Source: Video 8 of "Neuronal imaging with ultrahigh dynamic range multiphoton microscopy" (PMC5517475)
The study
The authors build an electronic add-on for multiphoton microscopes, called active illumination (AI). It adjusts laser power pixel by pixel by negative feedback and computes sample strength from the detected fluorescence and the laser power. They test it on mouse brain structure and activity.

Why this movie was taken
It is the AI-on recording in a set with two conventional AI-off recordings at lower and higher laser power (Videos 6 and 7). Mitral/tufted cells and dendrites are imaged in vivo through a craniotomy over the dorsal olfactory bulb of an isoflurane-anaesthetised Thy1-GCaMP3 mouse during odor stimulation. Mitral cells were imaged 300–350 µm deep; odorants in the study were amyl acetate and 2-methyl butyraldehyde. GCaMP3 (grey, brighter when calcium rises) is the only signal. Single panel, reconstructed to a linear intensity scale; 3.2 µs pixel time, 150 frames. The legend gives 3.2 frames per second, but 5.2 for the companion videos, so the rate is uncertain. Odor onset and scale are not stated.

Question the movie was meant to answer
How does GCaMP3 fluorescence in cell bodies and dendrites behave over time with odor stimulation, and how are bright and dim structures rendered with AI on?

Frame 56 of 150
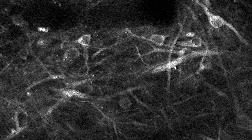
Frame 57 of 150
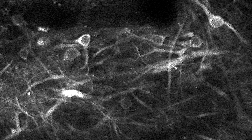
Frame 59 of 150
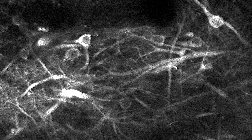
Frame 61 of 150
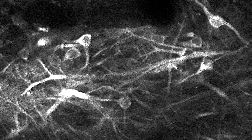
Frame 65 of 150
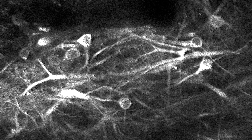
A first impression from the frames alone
Small round soma dips before it rises: possible inhibition followed by excitation. Seen: this soma is a clear disc at frame 52, dimmer at 56 and 57, very faint at 59, then bright with a process at 60–64. The notes record only the rise from 59 to 61, so part of that rise starts from a trough. The dip falls while the first responders switch on. Inference: early feed-forward inhibition, through periglomerular or granule cells, or loss of tonic input, followed by delayed excitation of the same neuron. Such biphasic mitral/tufted responses are known, but this one is not described here. A brief axial shift at response onset could do the same.

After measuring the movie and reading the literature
Cell's apparent dip is mostly brightening background
One small round olfactory-bulb cell seems to fade just before it responds to odor, but in three of three recordings its measured light did not fall during the fade; the tissue around it brightened first, and a small hidden drop cannot be ruled out.

What cannot be settled comes first: these movies have one colour and one plane, so the cell's own light cannot be separated from light leaking in from its surroundings. Everything below concerns one soma in three recordings of one field.

The first reader saw this round soma fade as other cells began to respond, then light up, and suggested inhibition followed by excitation. The fade is visible and the contrast between cell and surround falls in 3 of 3 recordings. But the soma's raw brightness is not lower during the fade in any of them: 57 to 62, 72 to 88 and 65 to 75 in Videos 8, 6 and 7, while the ring around it gains 18-24 units. At frame 59, 'very faint', the soma is about 3 SD above baseline. The same raw measure is lower at that time in two other somata in all three recordings, although those cells also vary spontaneously.

The order is clear. The surround rises first, at frames 53, 57 and 51, and the soma follows at 60, 61 and 57. For four to seven frames a roughly steady cell sits in a brightening field and the eye reads this as dimming. The delayed excitation is real, 3 of 3; a preceding inhibition is not established.

Several measurements go against a purely visual effect. Explaining the contrast loss with constant own light needs different leak fractions in the three recordings, about 0.25, 0.65 and 0.4. In Video 8 this soma rises least of all patches in the lower field, and its internal rim-to-nucleus pattern weakens (0.77-0.84 against 0.97 ± 0.06); the pattern does not weaken in Videos 6 and 7. Two other labelled somata mostly rise along with their surrounds, though they may be responding. With leak fractions of 0.4-0.5 a dip of 12-16% appears in Video 8 but stays near noise in the others; a large dip in all three needs a fraction near 1. Raw lows near frame 51 (Video 8) and 55 (Video 6) do not hold up after detrending or with a slightly larger disc. I therefore leave about 0.2 for a small true drop in Video 8.

Axial shift is unlikely: fixed structures do not dim. Active illumination is not the cause, since the fade occurs with it off.

The source paper marks this soma as example 3 in Fig. 5D,F for image quality and does not report the event. False negative transients from neuropil subtraction are documented in PMC5823956, and true mitral/tufted suppression in PMC6597857. The finding is ordinary.

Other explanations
1. Brief true inhibition partly hidden by bleed-through: about 0.2 for a small drop in Video 8, about 0.1 as a response repeated in all three. For: points (a)-(d) above. With coefficients 0.4-0.5 the corrected dip is 12-16% in Video 8 (z -6.0 to -7.4, 3-frame means, flat baseline). Against: the same coefficients give 9-10% (z -2.0 to -2.1) in Video 6 and 3-9% (z -1.0 to -2.3) in Video 7, near their pre-odor minima of -2.1 to -2.3. At 0.7: 29% (z -11.2), 14% (z -2.2), 23% (z -5.0). At 1.0: 61%, 46%, 58% (z -17.0, -4.6, -8.9). So a dip in all three needs a coefficient near 1; the lowest-rising other patches show 0.27-0.5.
2. Axial shift: about 0.03. Two fixed bright structures hold; no z-stack, so not formally excluded.
3. Active-illumination or display artefact: below 0.01. Fade occurs with it off, 2 of 2.
4. Noise as cause of the contrast fade: below 0.01; several frames long in 3 of 3.

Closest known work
Nearest: PMC5823956 (FISSA; opened in passages). It states that neuropil subtraction can give negative signals when neuropil exceeds the soma and shows such false negative transients. Same logic; it differs in using simulated and other in vivo data, not a visual fade in olfactory bulb. Nothing of biological novelty is left beyond this one example.
PMC6597857 (opened in passages): mitral/tufted GCaMP6f imaging; true inhalation-linked suppression in 8 of 93 mitral-odor and 5 of 240 superficial tufted-odor responses, detection dependent on baseline activity. Same cell class; true fluorescence decreases.
PMC3610170 (opened in passages): anaesthetised versus awake mitral/tufted dynamics; no matching single-cell dip in the passages read.
PMC8059884, PMC4219419 (not opened; abstracts in search results): diverse mitral/tufted temporal responses.

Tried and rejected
Soma-minus-ring trace as evidence of inhibition: rejected, since the ring moves and the raw soma does not fall. Bleed coefficients 0-1: the dip's size follows the coefficient chosen. Rim-to-nucleus pattern: reduced in Video 8 only; first windows for Videos 6 and 7 were slightly misplaced and were corrected, same conclusion. Attached thin process: contrast weakly lower in Video 8 (19.4 to 15.1, per-frame SD 3.6; individual frames down to 7.7), not lower in Videos 6 (14.7 to 18.3) and 7 (14.3 to 21.1) (original windows). Early raw lows at frame 51 (Video 8) and 55 (Video 6): not beyond pre-odor range after detrending, or dependent on disc size. Other labelled somata as bleed controls: inconclusive because they may respond.

